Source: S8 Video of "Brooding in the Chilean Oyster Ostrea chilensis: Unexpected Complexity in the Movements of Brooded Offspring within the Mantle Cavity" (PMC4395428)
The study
Females of this oyster hold their offspring free inside the mantle (pallial) cavity for about eight weeks. The authors put an endoscope through a hole cut in the shell of living adults and film how food, early embryos and later shelled larvae (veligers) are handled by the gills, food grooves and labial palps.

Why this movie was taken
It looks at veligers at the mother's gill lamella; a companion movie looks at embryos. The round field is the endoscope view (2.5 mm tip, xenon cold light, natural colour, no fluorescent marker). Oysters were kept in seawater at 17-18 °C with Isochrysis microalgae; filming began once the female was pumping. The on-screen text names veligers, principal filament, plicae of the lamella and ventral groove; later labels mark posterior (upper right) and anterior (lower left). Veligers in the study averaged 432 µm in shell length. Single view; no scale bar or clock, and playback speed is not stated. Some frames carry title text.

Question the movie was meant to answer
How do veligers behave in relation to the mother's gill lamella, and do they change position on it, by what path and in which direction?

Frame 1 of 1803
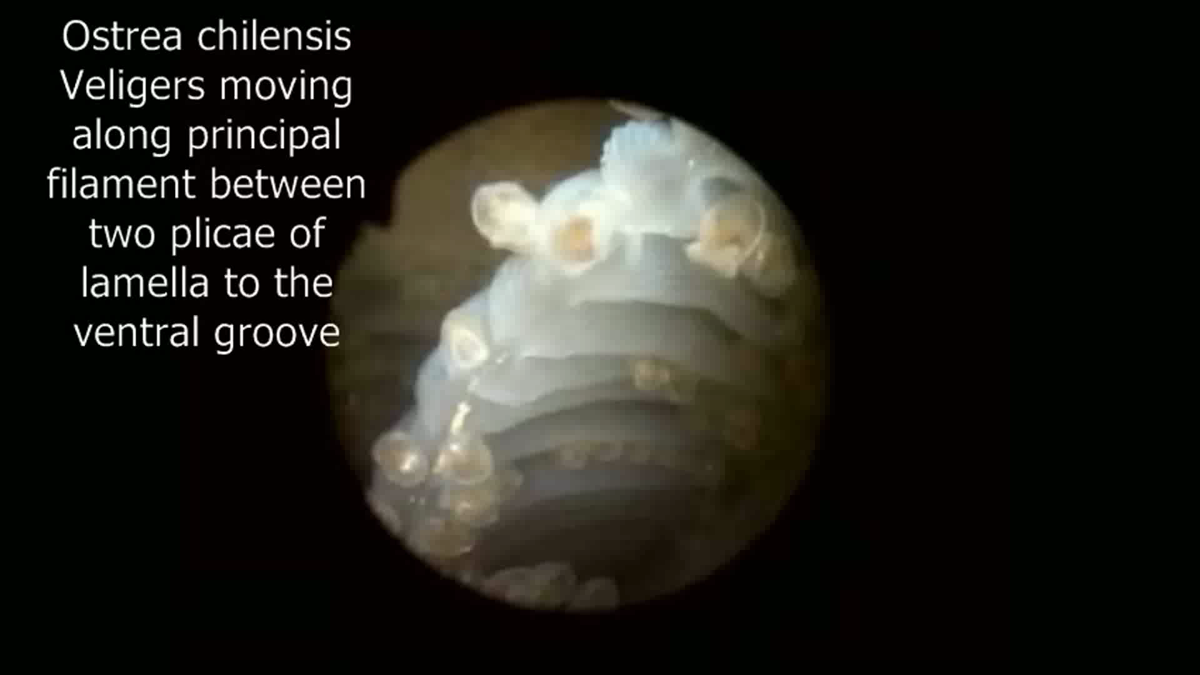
The system is a brooding mother's gill, which pumps water and collects food while sharing the pallial cavity with her free-lying veligers. Each lamella is folded into ridges, the plicae, with a principal filament at the bottom of each trough between them; here the plicae appear as parallel pale folds running to the free ventral edge, where the ventral groove lies. In oysters generally, lateral cilia on the filaments drive water through the gill, while frontal cilia and mucus carry trapped particles to marginal grooves and then anteriorly to the labial palps. The movie asks whether shelled veligers, far larger than microalgae, also travel these routes; the title says they move along the principal filament to the ventral groove, but a single frame cannot show movement.

At this moment veligers already sit in both places. Several line up in a trough between plicae, and others lie singly or clustered along the ventral margin. Their clear shells reveal tan-orange soft tissue, probably including the digestive gland. A bright strand beside the marginal veligers may be mucus-bound material, suggesting that the groove is carrying particles. Cilia are not resolved, so whether maternal cilia, water flow or the veligers' own velum would move them remains open.

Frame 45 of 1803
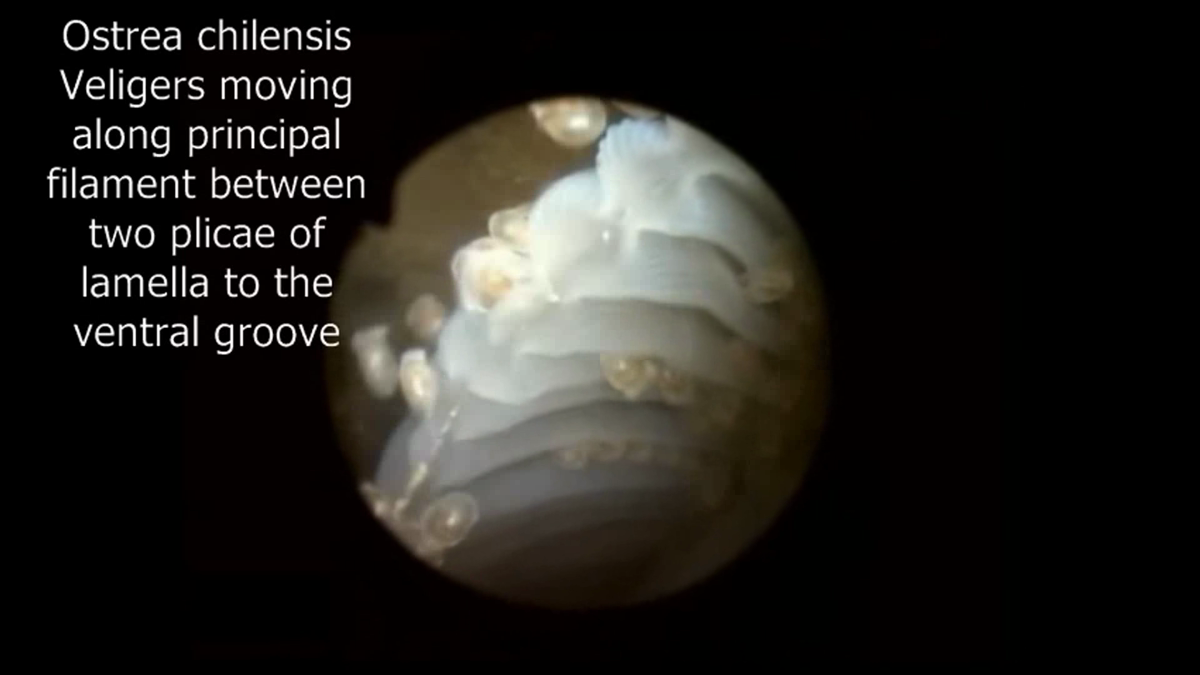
The gill is now visibly moving veligers along two connected paths. Along the ventral margin, several veligers shift anteriorly (using the direction labels shown later in the movie). The bright strand shifts the same way, and part of the anterior cluster leaves view. Larvae and particles moving together, while the plicae stay nearly in place, suggests a shared carrier, probably the ciliary-mucus current of the ventral groove. This strengthens the earlier suggestion that the groove is active.

On the lamella, one veliger travels across the plicae toward the ventral margin, turning as it goes, and rises off the surface. It then vanishes from the gill as a veliger appears in the pallial water beyond the posterior edge, probably the same animal, so some larvae reach the margin only to leave it. A small group in a trough creeps ventrally, whereas the row in another trough barely moves, so transport is uneven, perhaps because crowding or contact with the filament slows it.

Other veligers lie in the water just off the anterior edge and move posteriorly, opposite to the groove. Swimming or a pallial current therefore adds to ciliary carriage.

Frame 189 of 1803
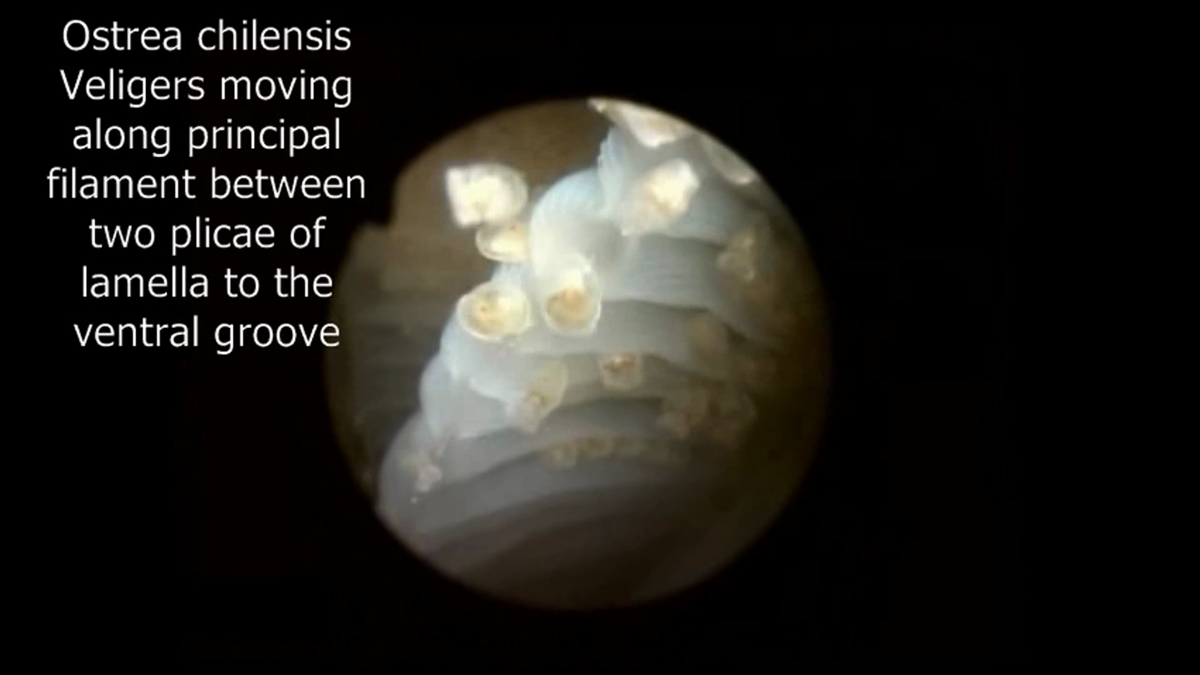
A fresh batch of veligers reaches the gill from its posterior side, while the carriage seen earlier continues. Newcomers pass obliquely over successive plicae, anteriorly and toward the ventral margin, and one arrives beside the groove. Because they cross the folds, the principal-filament troughs are not the only route; water flow, crest cilia or swimming probably carries these larvae. Another newcomer, more dorsal, rises clear of the lamella as it crosses, passes over the margin with a frilly structure showing, probably its velum, and ends in the pallial water. Earlier, a marginal veliger also breaks away and moves posteriorly through the water until it fades from view, so the margin loses larvae as well as gaining them.

In one trough, the leading veliger creeps ventrally, then advances faster and separates from its group, fitting slow carriage along a principal filament. Another veliger settles into the trough behind it. The neighbouring row still barely moves.

At the margin, a veliger travels steadily anteriorly and the bright strand clears from view, supporting groove transport. Yet one marginal veliger stays put throughout while others pass, so it is probably lodged between plicae or out of reach of the current. Position and contact probably matter more than larval size alone.

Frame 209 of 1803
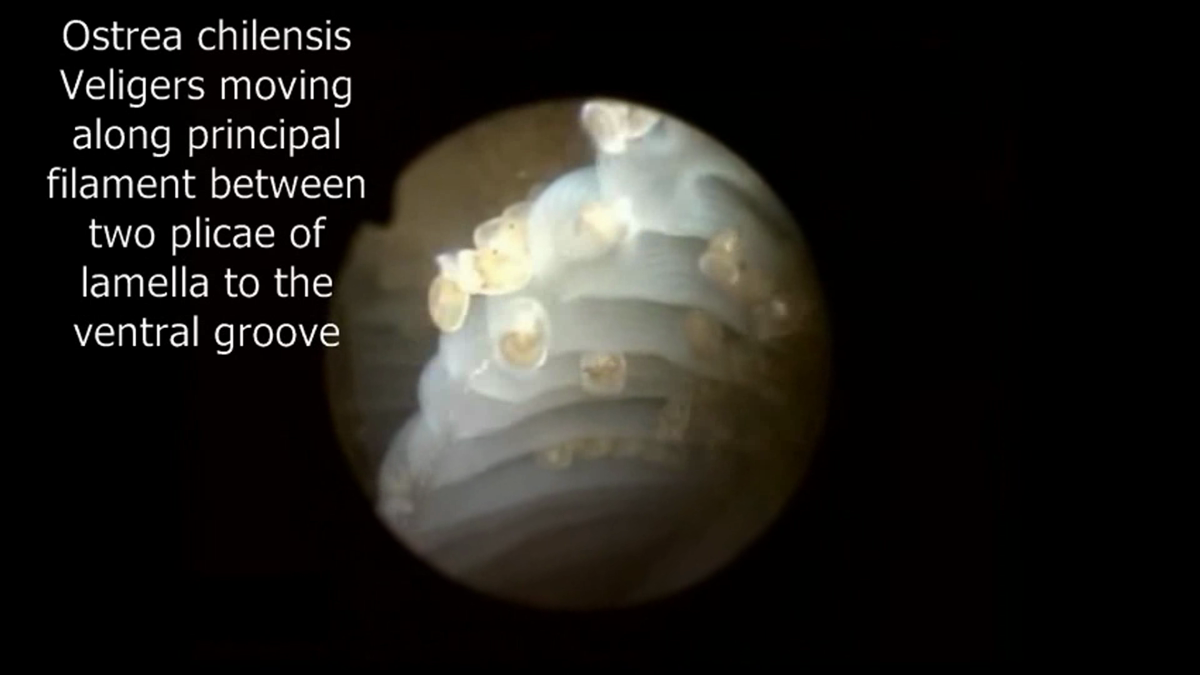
One veliger now completes the lamella-to-margin route, then departs from the anterior transport seen earlier. It slides along its trough to the free edge, slowly at first and then faster, fitting carriage along a principal filament. As it emerges, a pale, frilly projection leads its shell, probably the extended velum. The larva swings outward, moves posteriorly and reaches the marginal cluster. Another marginal veliger also shifts posteriorly, closing against a neighbour that hardly moves. The larva already loose in the pallial water travels posteriorly and fades from view, and a small body off the anterior edge moves the same way.

Velar swimming could explain these movements, but a water current outside the gill edge could too: captions on companion films of this study describe a female counter-current carrying embryos and veligers posteriorly.

Maternal carriage along the lamella has not stopped: a veliger on the plicae drifts ventrally and anteriorly beside a beaded strand that keeps pace with it, probably mucus-bound particles, and others creep ventrally. Reaching the margin therefore does not commit a veliger to anterior groove transport.

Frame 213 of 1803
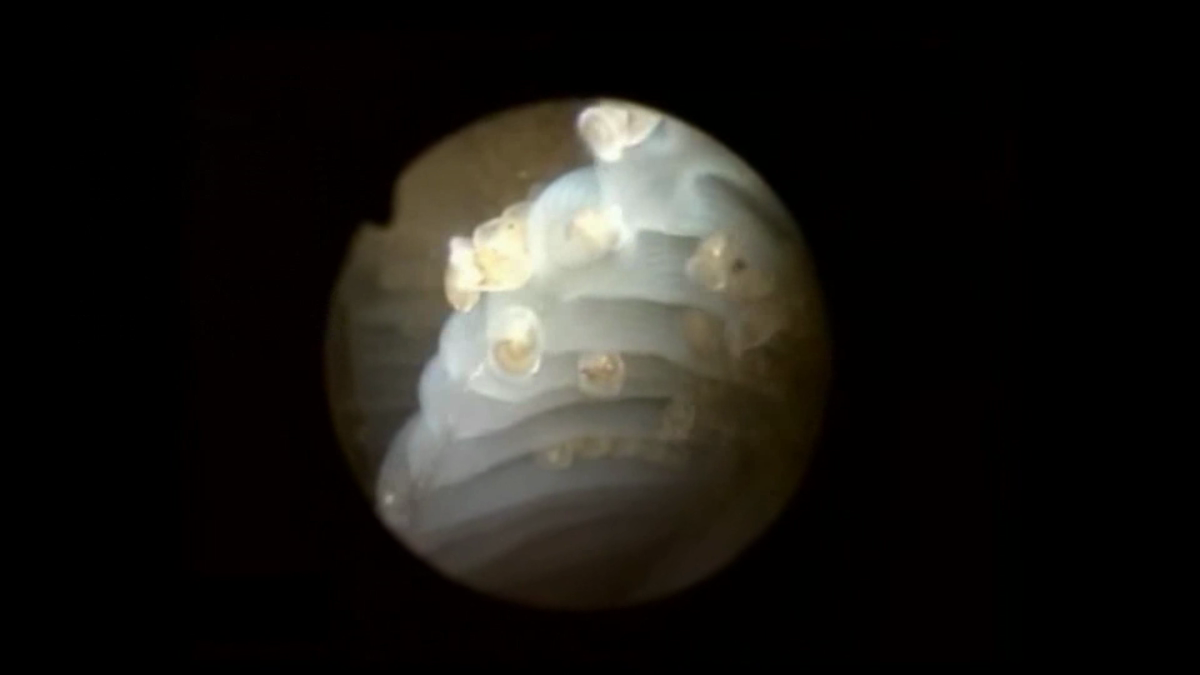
The gill keeps delivering veligers ventrally at uneven speed over this very short interval. Two dorsal larvae on the posterior part of the lamella advance toward the free margin, the trailing one slightly farther, so they draw closer together. A veliger nearer the edge edges ventrally and anteriorly, whereas its neighbour on the next plica and the row in the trough hardly move. This fits carriage that depends on each larva's contact with the ciliated surface, although pallial flow could also contribute.

At the margin, the veliger that emerged from its trough is still moving: less of it shows as it tucks posteriorly against, and partly behind, the cluster. Velar beating, the water current outside the edge or contact with its neighbours could each move it; the cilia are not resolved. The rest of that cluster holds its place, so these larvae are still not being swept anteriorly together.

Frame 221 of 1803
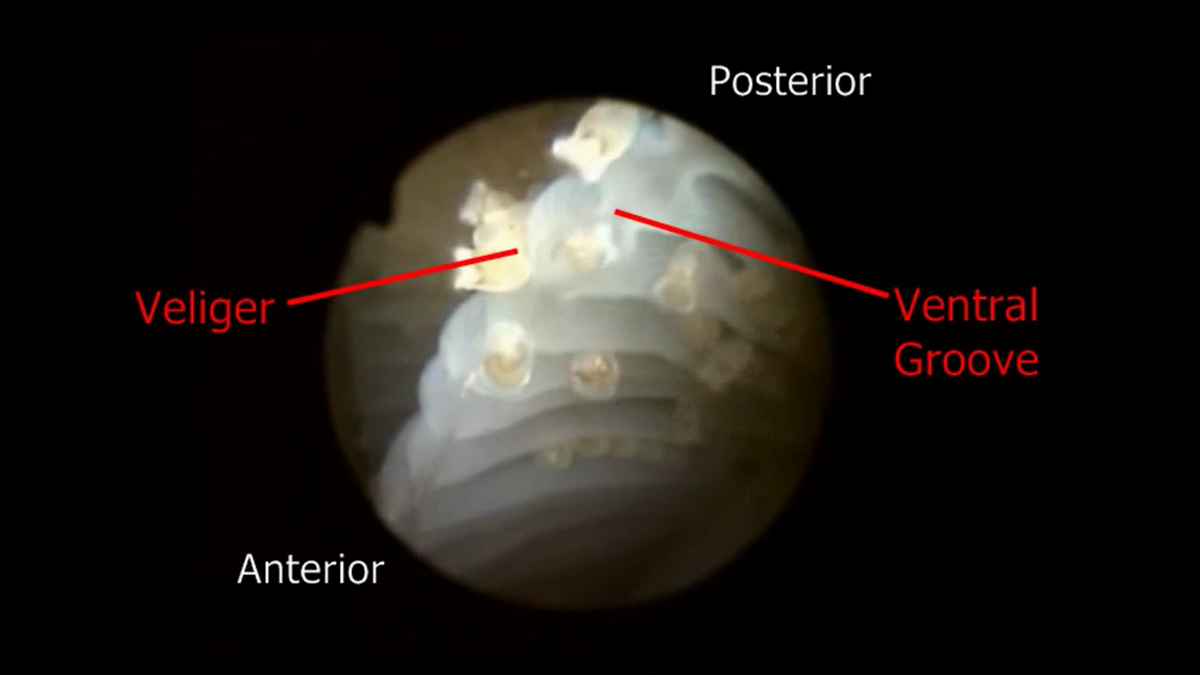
Marginal veligers are not simply being carried: several now hold pale, frilly projections, probably extended vela, out into the pallial water. The posterior marginal veliger turns this projection outward as it edges anteriorly. At the cluster, the larva that tucked in on the anterior side disappears behind its neighbours, and a larva then stands out on the posterior side with its frill outward. This is probably the earlier trough traveller slipping past the cluster, so its posterior movement continues while the cluster itself keeps its place. Velar beating or the water current outside the edge could each carry it; the lodged larvae beside it are not moved.

On the lamella, the leading posterior veliger moves ventrally and anteriorly while the one behind it barely advances, so the gap that was closing opens again. A fainter, more dorsal larva also moves the same way, turning. The row in the trough stays still. These changes of speed within a short time favour intermittent contact with the ciliated surface over one uniform flow.

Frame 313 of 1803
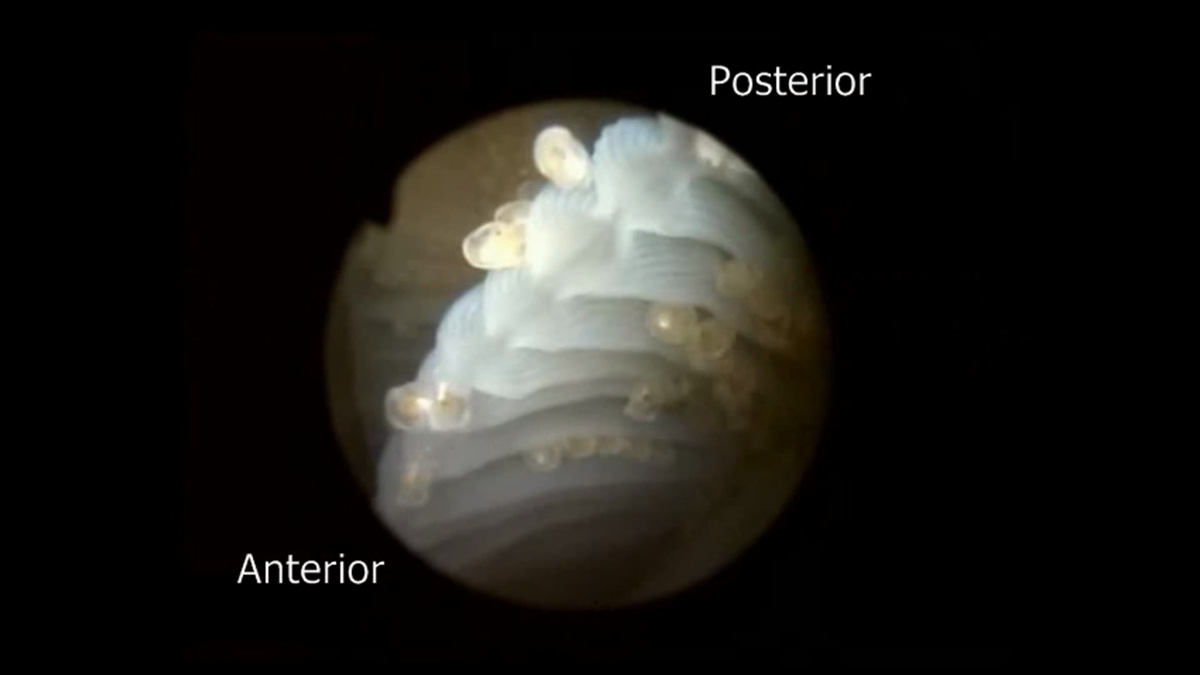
The gill now sends veligers in two opposite directions at once. Inside the free edge, larvae arriving from the lamella run anteriorly in sequence: two from the anterior plicae reach the edge, another follows from beside the stalled cluster, and together they make a loose train of three, two nearly touching. Their shared path fits ciliary-mucus carriage in or beside the groove.

Outside the edge, larvae that come free go posteriorly. The one behind the cluster moves off and fades from view. The posterior marginal veliger first slides anteriorly, then a larva that has lifted off the lamella passes over it and both are swept off posteriorly, so closely that they cannot be told apart. Next, a clustered larva with a frilly, probably extended velum swings outward and travels posteriorly until it fades. Some of these larvae show an open velum, so swimming is possible, but their common direction also suits a maternal counter-current.

The larvae that remain in the cluster show smooth shells without projections, so their vela are probably retracted, yet they hold their place; lodging between plicae is plausible. A newcomer arrives posteriorly and moves anteriorly along the edge. The trough row stays put, so delivery remains uneven.

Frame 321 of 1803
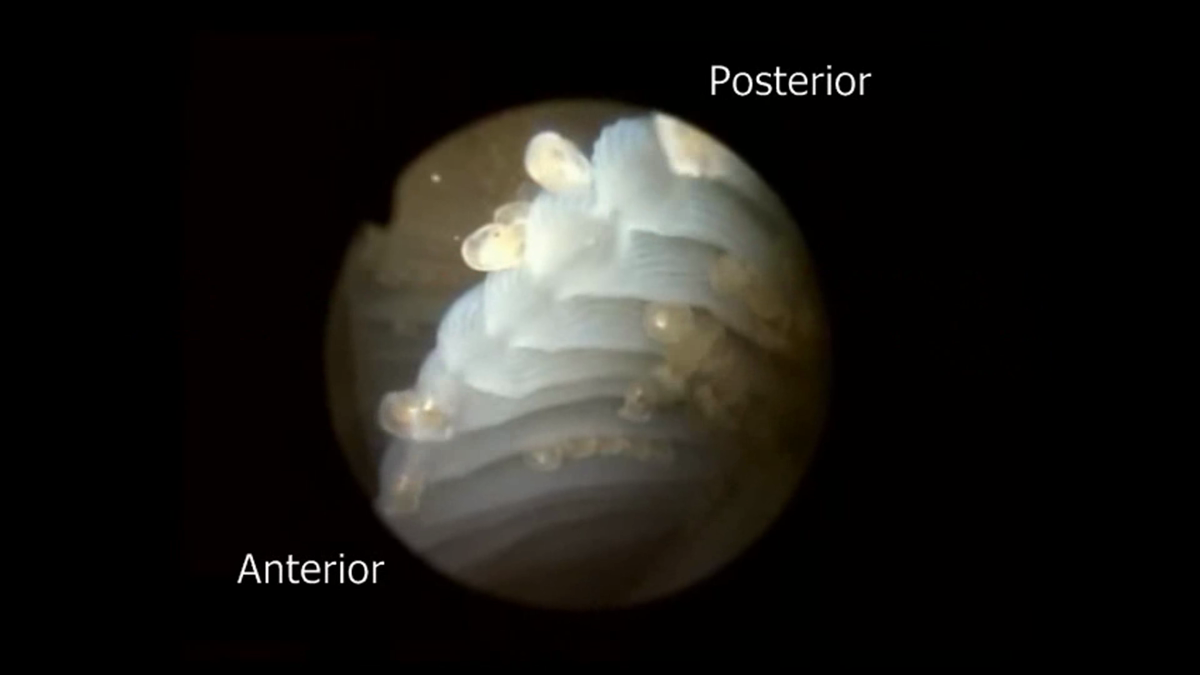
Carriage along the ventral margin continues, but the veligers in the train move at different speeds. All three advance anteriorly over this short interval, and the rear member of the touching pair gains on the one ahead until their shells overlap in view. A shared groove current would explain the common direction; contact with the gill edge probably slows the leader, so larvae bunch up as they travel.

The posterior marginal veliger edges slightly anteriorly and turns its shell, while the cluster ahead of it stays put. Small particles appear in the pallial water beside these nearly stationary larvae. This again favours a physical hold at the plicae, although the particles' path is too uncertain to give the water's direction.

More dorsally, one veliger creeps ventrally and the trough row remains still. A pale mass obscures its neighbour on the plica above, perhaps another larva passing in front. Another bright body, probably a veliger near the lens, enters over the posterior plicae, suggesting that supply continues.

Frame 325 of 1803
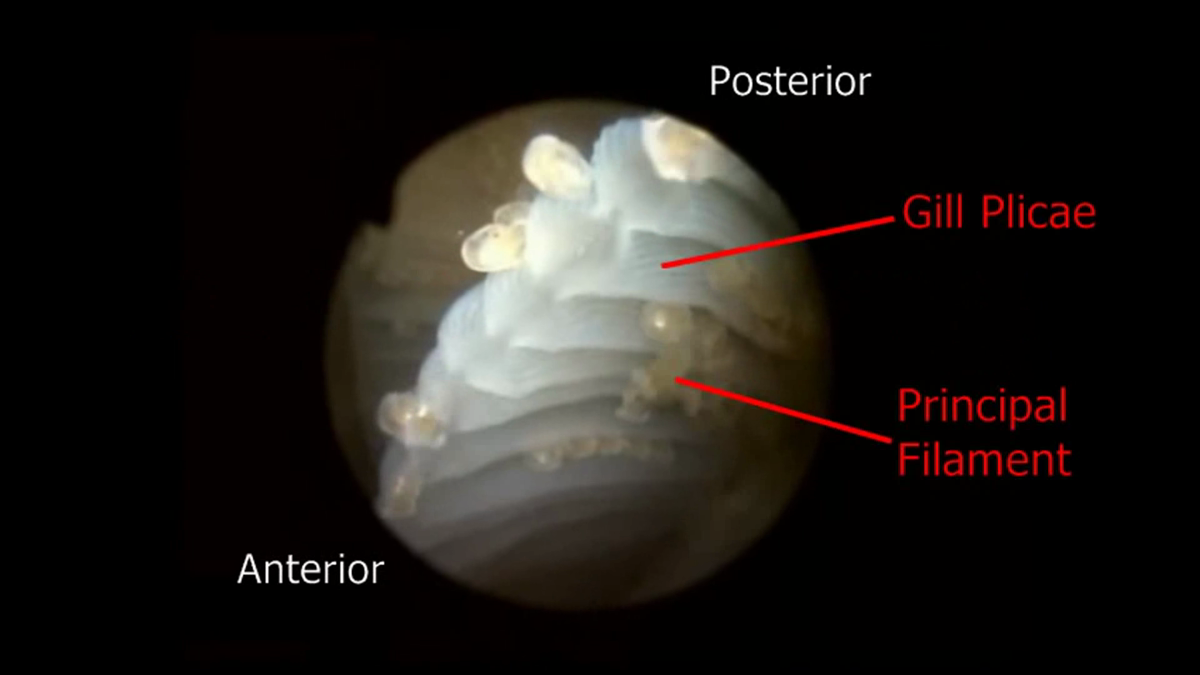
The gill keeps supplying veligers from its posterior, dorsal side, while those already at the margin barely advance over this very short interval. The bright body that was entering over the posterior plicae moves further ventrally, and its rounded, clear-edged form now supports its identity as a veliger. The pale mass also shifts ventrally and anteriorly, spreading across the trough toward the larva on the next fold. Crossing the folds suggests it is passing above the surface, in pallial flow or by swimming; it could be one or more larvae, or larvae bound in mucus.

The new labels confirm the plicae as ridges and place the principal filament in the trough between them, though the mass partly covers that spot. Beneath it, the trough row hardly changes, again showing that lying in a trough does not guarantee quick carriage. The marginal train inches anteriorly, its touching pair still together, and the stalled cluster holds its place.

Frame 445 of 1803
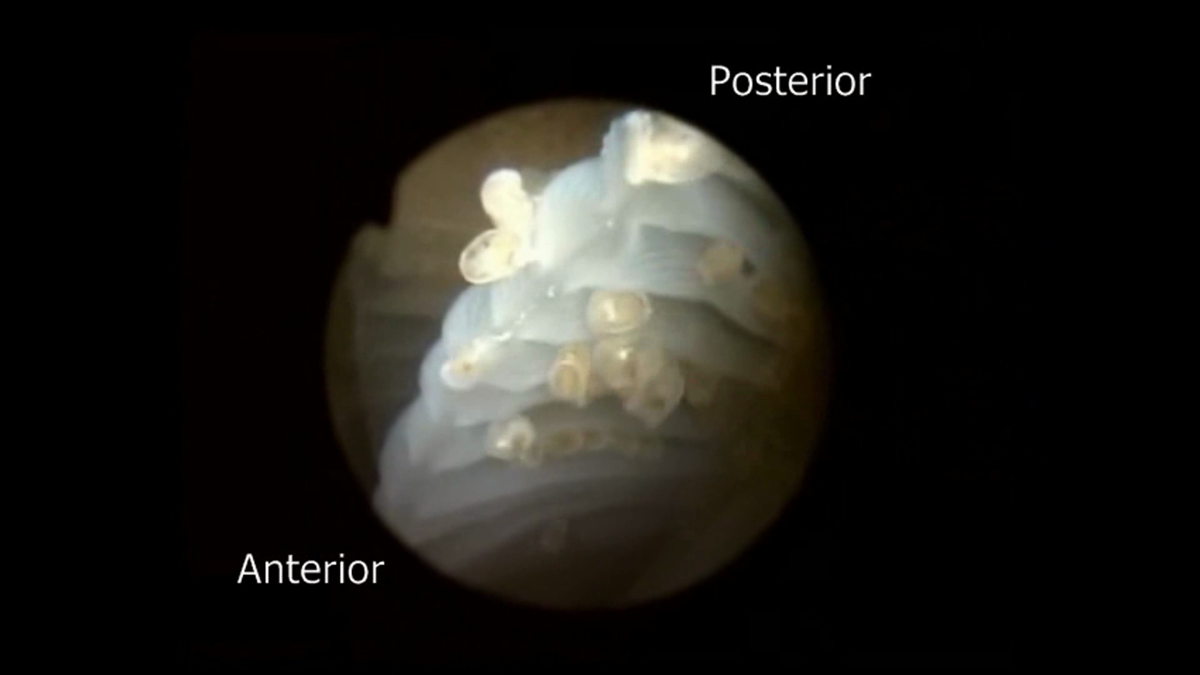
The gill delivers larvae over the same posterior plicae, but they end up differently. One arrives from the dorsal side, crosses the folds ventrally and reaches the free edge with a frilly, probably extended velum in front. It then turns, passes posteriorly outside the stalled cluster and fades in the pallial water. Another bright larva rises over the posterior folds and is soon lost past the posterior edge. A third instead moves steadily anteriorly, with a beaded strand trailing along its path, probably mucus-bound particles. The beads lie along the line of the labelled ventral groove, so this larva and strand probably share its ciliary-mucus current.

The three-larva train also divides. Its leader and one follower clear the anterior margin, while another, and then a frilly larva that emerges beside it, come off the edge and move posteriorly. A further larva passes posteriorly through the water from the anterior side. Swimming or a maternal counter-current could carry these animals; the groove evidently does not hold every larva it moves.

The posterior marginal larva closes on its neighbour, then both stay put. The pale mass now resolves into several shelled veligers, confirming that it was larvae. They crowd around the labelled trough, and one probably spills across the fold to the ventral end of the long-stationary row.

